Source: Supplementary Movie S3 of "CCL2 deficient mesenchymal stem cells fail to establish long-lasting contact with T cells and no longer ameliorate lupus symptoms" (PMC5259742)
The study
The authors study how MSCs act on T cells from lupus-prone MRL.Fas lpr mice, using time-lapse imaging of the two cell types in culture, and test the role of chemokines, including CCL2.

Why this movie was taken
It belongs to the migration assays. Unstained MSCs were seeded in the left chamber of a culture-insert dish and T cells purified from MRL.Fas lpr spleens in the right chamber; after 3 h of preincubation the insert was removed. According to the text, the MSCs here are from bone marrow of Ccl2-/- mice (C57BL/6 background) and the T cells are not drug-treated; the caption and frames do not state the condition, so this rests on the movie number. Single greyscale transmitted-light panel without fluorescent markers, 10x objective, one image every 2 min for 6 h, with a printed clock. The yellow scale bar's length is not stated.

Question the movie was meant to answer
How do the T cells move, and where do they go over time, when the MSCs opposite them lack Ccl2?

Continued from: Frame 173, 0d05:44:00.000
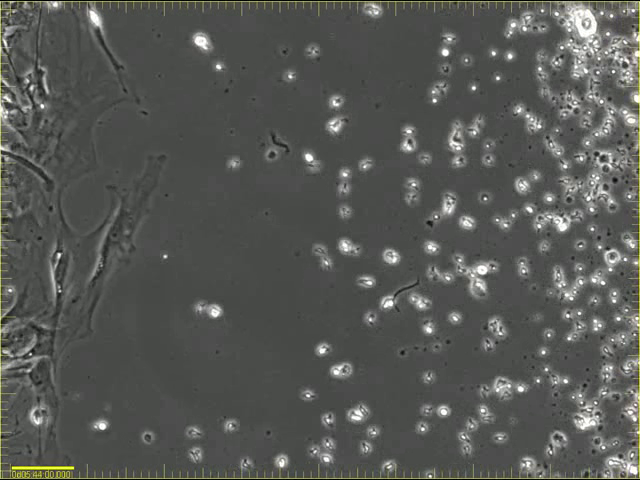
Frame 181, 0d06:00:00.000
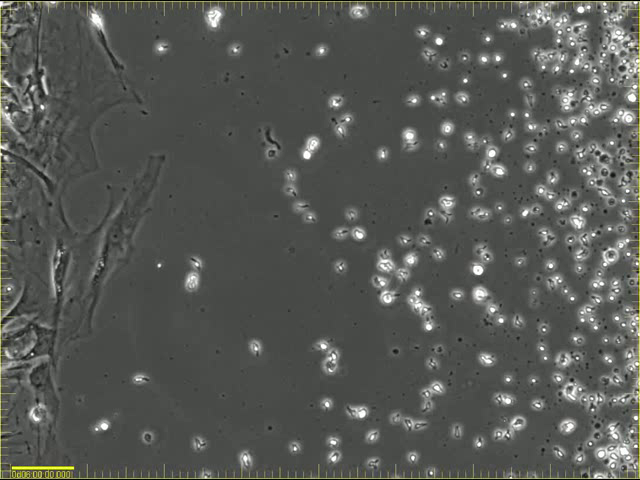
At six hours the T cells have dispersed into the gap without forming a front, and none of those followed has settled lastingly on the MSCs. The thin and thick cells that met last time stay in contact throughout and travel two to three body lengths, mostly parallel to the margin and slightly inward, so T–T adhesion again permits crawling.

The thin cell nearing the large T cell brushes past within minutes and advances about three lengths more. In the lower gap, one cell advances obliquely while its neighbour runs parallel to the margin, bearing slightly outward.

The much larger refractile body moves gapward and out of the upper border, cause unknown. T cells line up where the fibre was, hiding or tilting it. A large cell again flattens with a dark centre, then rounds.

The MSCs stay anchored. This fits random spreading with weak directional bias, but attributing that to missing CCL2 requires the comparison movie.

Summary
T cells and MSCs share this culture but move very differently. The T cells crawl rapidly with weak, changeable adhesion, probably by actin protrusion and myosin contraction, typically shifting about two thirds of a body length in 4 min. The MSCs remodel slowly on firmer adhesions. At 0 h most T cells lie on their own side, with about ten well inside the gap. By 0:40 individuals crawl toward the MSCs, away from them, and along the gap. T cells first touch the stroma at about 0:45 and leave; a large one touches it from about 1:40 and then hovers nearby for hours. Another touches the lower MSC margin at 3:56, leaves, returns at 4:40, crawls into the marginal stroma and comes out about a quarter of an hour later. Meanwhile T cells form and break clusters, some travelling while joined, and three break up and probably die. From about 2:20 their dense zone broadens into the gap, with few cells far ahead. The MSCs look anchored over short intervals, but over six hours the pointed sheet extends by roughly three T-cell lengths and the upper stroma spreads.

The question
The movie answers partly. Facing MSCs that presumably lack Ccl2, the T cells move vigorously and spread gradually: counted bodies in the middle of the gap rise from 9 to 58 in six hours, but only from 7 to 10 in the part nearest the MSCs. Cells tracked in the gap show no net inward movement in the first two hours, and only about an eighth of a body length per 4 min in the last two, when the crowd behind them has grown. Loose debris drifts along the margin about as fast as the T cells' mean shift in that direction, so weak flow may explain that component, not the inward one. None I followed settled lastingly; every contact ended in release. Random dispersal from a crowded side could explain this, and weak attraction by other chemokines remains possible. In the paper's Movie S1, whose condition I could not confirm, T cells are already biased toward the MSCs in the first 80 min (over a quarter of a body length per 4 min) and crowd the MSC margin by six hours, so such an advance is possible in this kind of assay. Attributing the difference to CCL2 needs matched wild-type MSCs, a no-MSC control and equal cell input.

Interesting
1. One large T cell lingers near the MSCs, mostly without touching them (about 2:20–5:44), often changing shape with little displacement. It could be sensing a short-range cue or be intrinsically slow, perhaps an activated blast. Confidence in the behaviour is high, in any cue low. Tracking cells of similar size near and far from MSCs, with CD4, CD8 and activation labels, would help.

2. T cells crawl while joined, including a mid-gap pair that separates by 3:40 and another near the stroma at 6:00. Adhesion may therefore influence spreading without setting direction. I am confident of joint travel; LFA-1–ICAM-1 involvement is a guess. Blocking LFA-1 and comparing pair lifetime and speed would test it.

3. Three T cells in the gap break up into a bright core with pale remnants or small round fragments, at about 0:25, 0:48 and 3:36. The last lies about two body lengths from the MSCs, the others far from them, so MSC contact is not required. Apoptosis is likely from the shape; lpr T cells lack functional Fas, so another route would be expected. Annexin V and a caspase reporter would test it.

4. Large cells on the T-cell side repeatedly flatten with dark centres and round again (from about 2:56). They could be blasts or myeloid contaminants attracting neighbours. The shape cycle is moderately certain, identity unknown. Live CD3 and CD11b labelling would distinguish them.

